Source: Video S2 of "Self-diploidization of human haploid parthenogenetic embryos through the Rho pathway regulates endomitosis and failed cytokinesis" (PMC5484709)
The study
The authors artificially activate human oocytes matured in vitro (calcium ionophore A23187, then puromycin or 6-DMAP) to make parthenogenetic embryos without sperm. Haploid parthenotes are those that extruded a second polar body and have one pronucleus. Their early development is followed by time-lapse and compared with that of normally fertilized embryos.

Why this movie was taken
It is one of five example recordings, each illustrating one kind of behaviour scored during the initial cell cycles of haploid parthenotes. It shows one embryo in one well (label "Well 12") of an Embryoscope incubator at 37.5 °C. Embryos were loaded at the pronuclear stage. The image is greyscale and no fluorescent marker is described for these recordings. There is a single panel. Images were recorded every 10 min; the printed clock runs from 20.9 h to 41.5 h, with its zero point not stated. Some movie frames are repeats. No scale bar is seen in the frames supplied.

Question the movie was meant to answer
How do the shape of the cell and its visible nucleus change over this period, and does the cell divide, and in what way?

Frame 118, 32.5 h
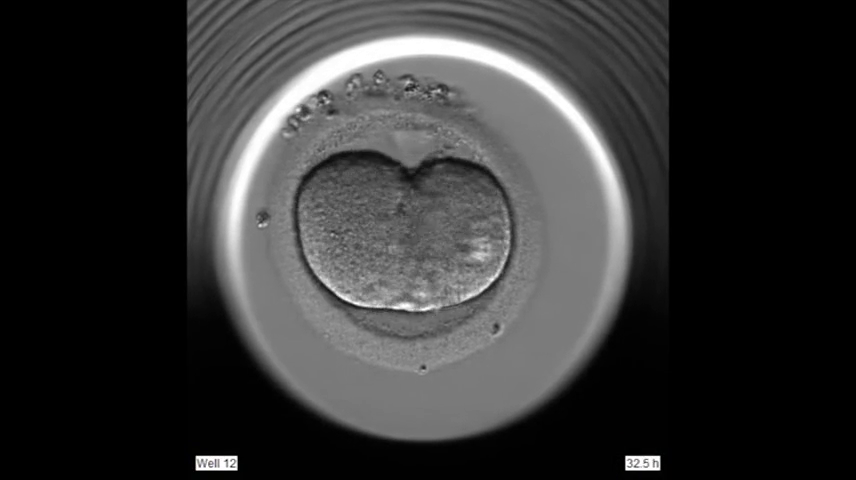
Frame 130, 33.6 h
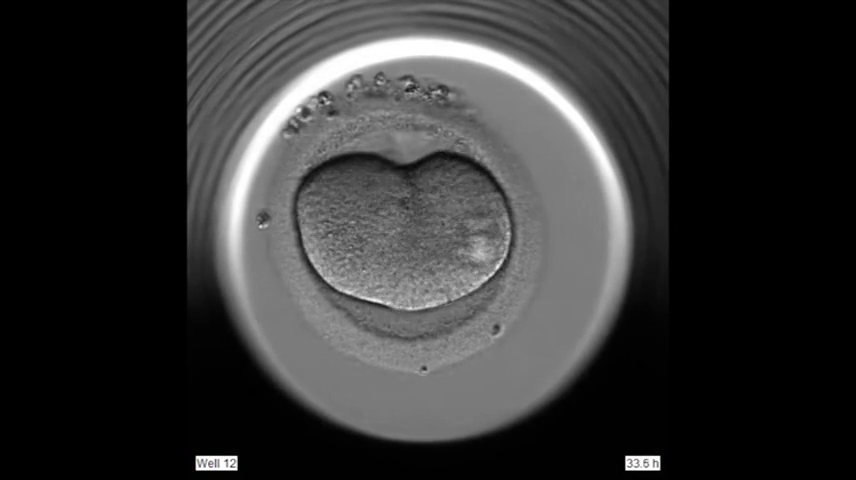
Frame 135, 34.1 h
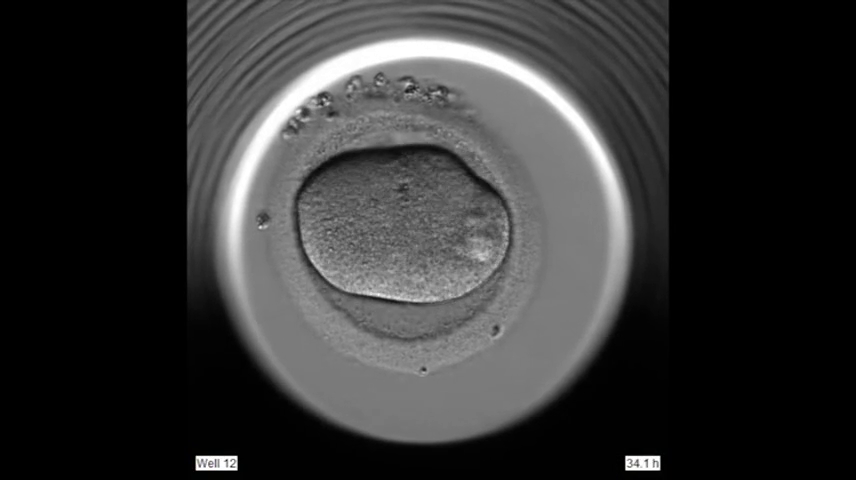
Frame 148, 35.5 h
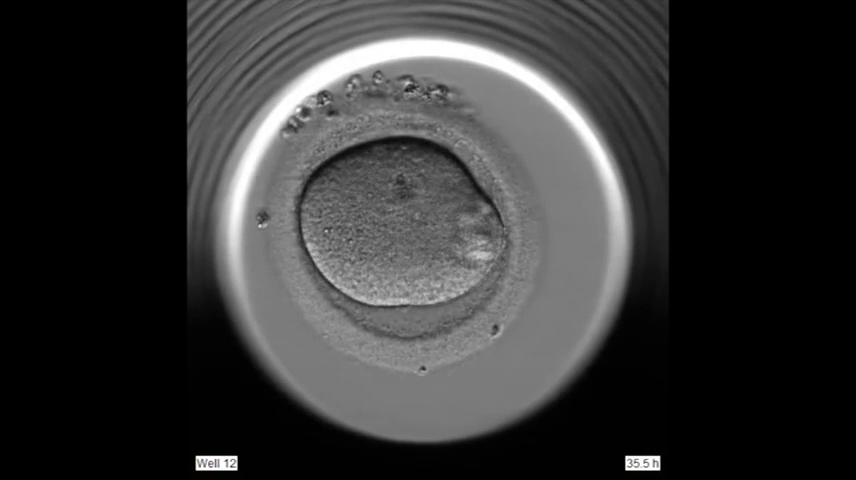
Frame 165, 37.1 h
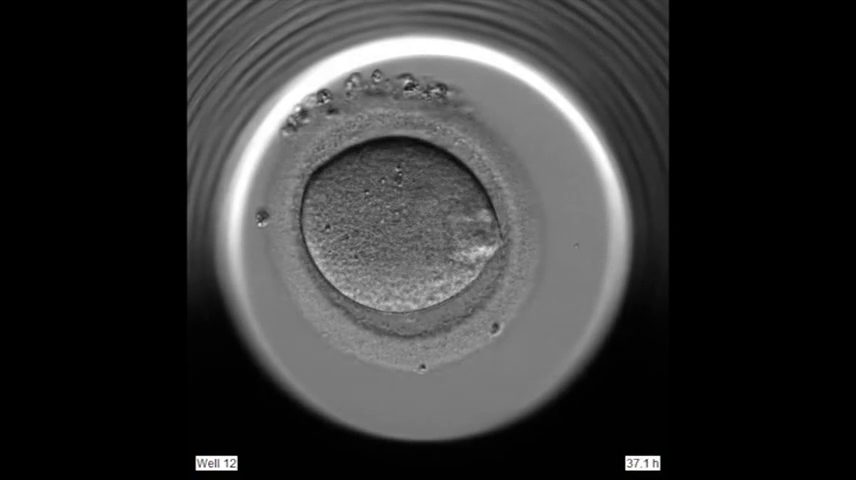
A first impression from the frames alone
Cortical deformations appear successively closer to the polar-body end, as if a contraction wave were sweeping there. Seen: the first notch opens in place by 34.1 h, and a new dent forms on the shoulder nearer the refractile patch (34.1-34.6 h). That flank then flattens (35.0-35.5 h), and the patch-bearing end becomes pointed (about 36-38 h). On the far side, a very shallow concavity lies toward the granule-rich lobe at 33.6-34.1 h and nearer the middle by about 34.5-35.4 h, so it also seems to shift toward that end. Known: frog and starfish eggs show Rho and actin waves and pole-directed surface contraction waves around M-phase. Inference: the second 'furrow' and the far-side dimple may be one travelling contraction converging on the polar-body pole, rather than separate misplaced furrows.

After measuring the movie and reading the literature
Second dent after failed furrow; wave not supported
In one sperm-free human egg, as the first dividing furrow opened up again a separate dent formed nearer the polar-body end and stayed in nearly the same place for almost two hours, which does not look like a ripple sweeping along the surface, although what made the dent was not tested.

What cannot be tested comes first: this is one embryo in one focal plane, imaged every ten minutes, with no actin, Rho or spindle marker. The cause of its dents is therefore inference.

The egg begins to divide, fails and rounds up. I traced its outline in each distinct image from about 30.6 h and measured how deep and where it is dented. In this 1 of 1 failed-cytokinesis recording the second dent is real. The first furrow is 17.7 px deep at 33.2 h and almost gone at 34.1 h. A new dent on the flank nearer the polar-body end is absent at 33.7 h, deepest at 34.6 h (4.7 px) and gone by about 36.0 h. The cytoplasm turns only about 1.3 degrees, so rotation is not the cause.

The travelling wave is not supported. By three measures the fading notch moves away from the polar-body end. The new dent arises about 65 degrees away, with no dent crossing the gap, and then creeps only 9 degrees. Dents of 8 px warped into real images and made to travel are followed on both flanks; 4 px dents are not followed reliably. The far-side shift seen by the first reader is mostly at the noise floor; only a brief 1-2 px concavity at 35.2-35.4 h is clear. A wave that was very shallow, or that crossed between two images, would escape, but would not explain a dent lasting almost two hours.

The best reading, about 60%, is a second, weaker and one-sided furrow-like attempt. Several measurements count against it or fit rivals too: no clear matching furrow opposite, a small depth, a slight poleward creep, and outward movement of the first notch at the moment the flank goes in, as passive rebound would give. The pointed end follows as the cell narrows, and the refractile bodies are later left outside; a tether is likely but unproven.

None of the four other movies is a comparable one-cell failure, so repetition is untested. The paper shows this embryo's single furrow and two later nuclei, plots failure rates and durations, and does not mention the second dent. Its missing RhoA signal came mostly from embryos that never furrowed, so it explains this cell only loosely. In starfish blastomeres Rho waves gather at the equator, not the pole. What remains new is a modest single-cell detail of a known failure.

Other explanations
(1) One contraction wave converging on the polar-body end, about 7%. For: order on the near flank, 9 deg creep, a slightly poleward-sloping inward displacement at 33.7-35 h. Against: first notch moves the other way by three measures, no dent crosses the gap though one of 8 px would be followed, dent stands for ~1.8 h, no reliable far-side movement. A crossing faster than 10 min, or a shallow one (<=4 px imprint), would be missed.
(2) One contractile ring slipping or tilting about its lower edge, about 15%. For: the lower indentation returns to about the same site (~270 deg). Against: no intermediate upper position; first notch nearly gone before the second is deep.
(3) Passive rebound or buckling inside the zona as the first notch refills, about 18%. For: outward motion at ~90 deg coincides with inward motion at ~30 deg. Against: the dent deepens from 1.4 to 4.7 px after the notch has closed.
(4) Rotation, drift, repeated frames: excluded. A change out of the single focal plane cannot be excluded.

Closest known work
Nearest, opened in full: PMC5484709 (source). Same embryo and furrow regression; new here is only the second, separate dent and its measured position and timing. PMC4905281 (passages opened): Rho-actin waves in dividing starfish blastomeres leave the poles and gather at the EQUATOR, opposite to the proposed sweep. PMC5177604 (passages opened): local ECT2 at the equator of human cells gives one-sided furrows that need not complete; polar targeting gave no furrow (8/8 cells), which differs from, and gives no support to, a furrow nearer a pole. PMC9356443 (abstract passages only): reverse cleavage in human embryos includes failed cytokinesis; furrow site not checked. Search entries only: PMC9016623 (unilateral furrows, Dictyostelium), PMC4074839 (human cleavage anomalies), PMC11989818 (second polar body movements).

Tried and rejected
Rotation, drift and repeats. Diagonal curvature band at two smoothing scales: none links the dents. A synthetic-outline control was too weak because it skipped the tracing; replaced by an end-to-end one on real images, which lowered confidence in the far-side readings. Nuclear positions as a clue to the spindle: nuclei not clear enough at 34-37 h to use. Same sequence in S1, S3, S4, S5: not found.

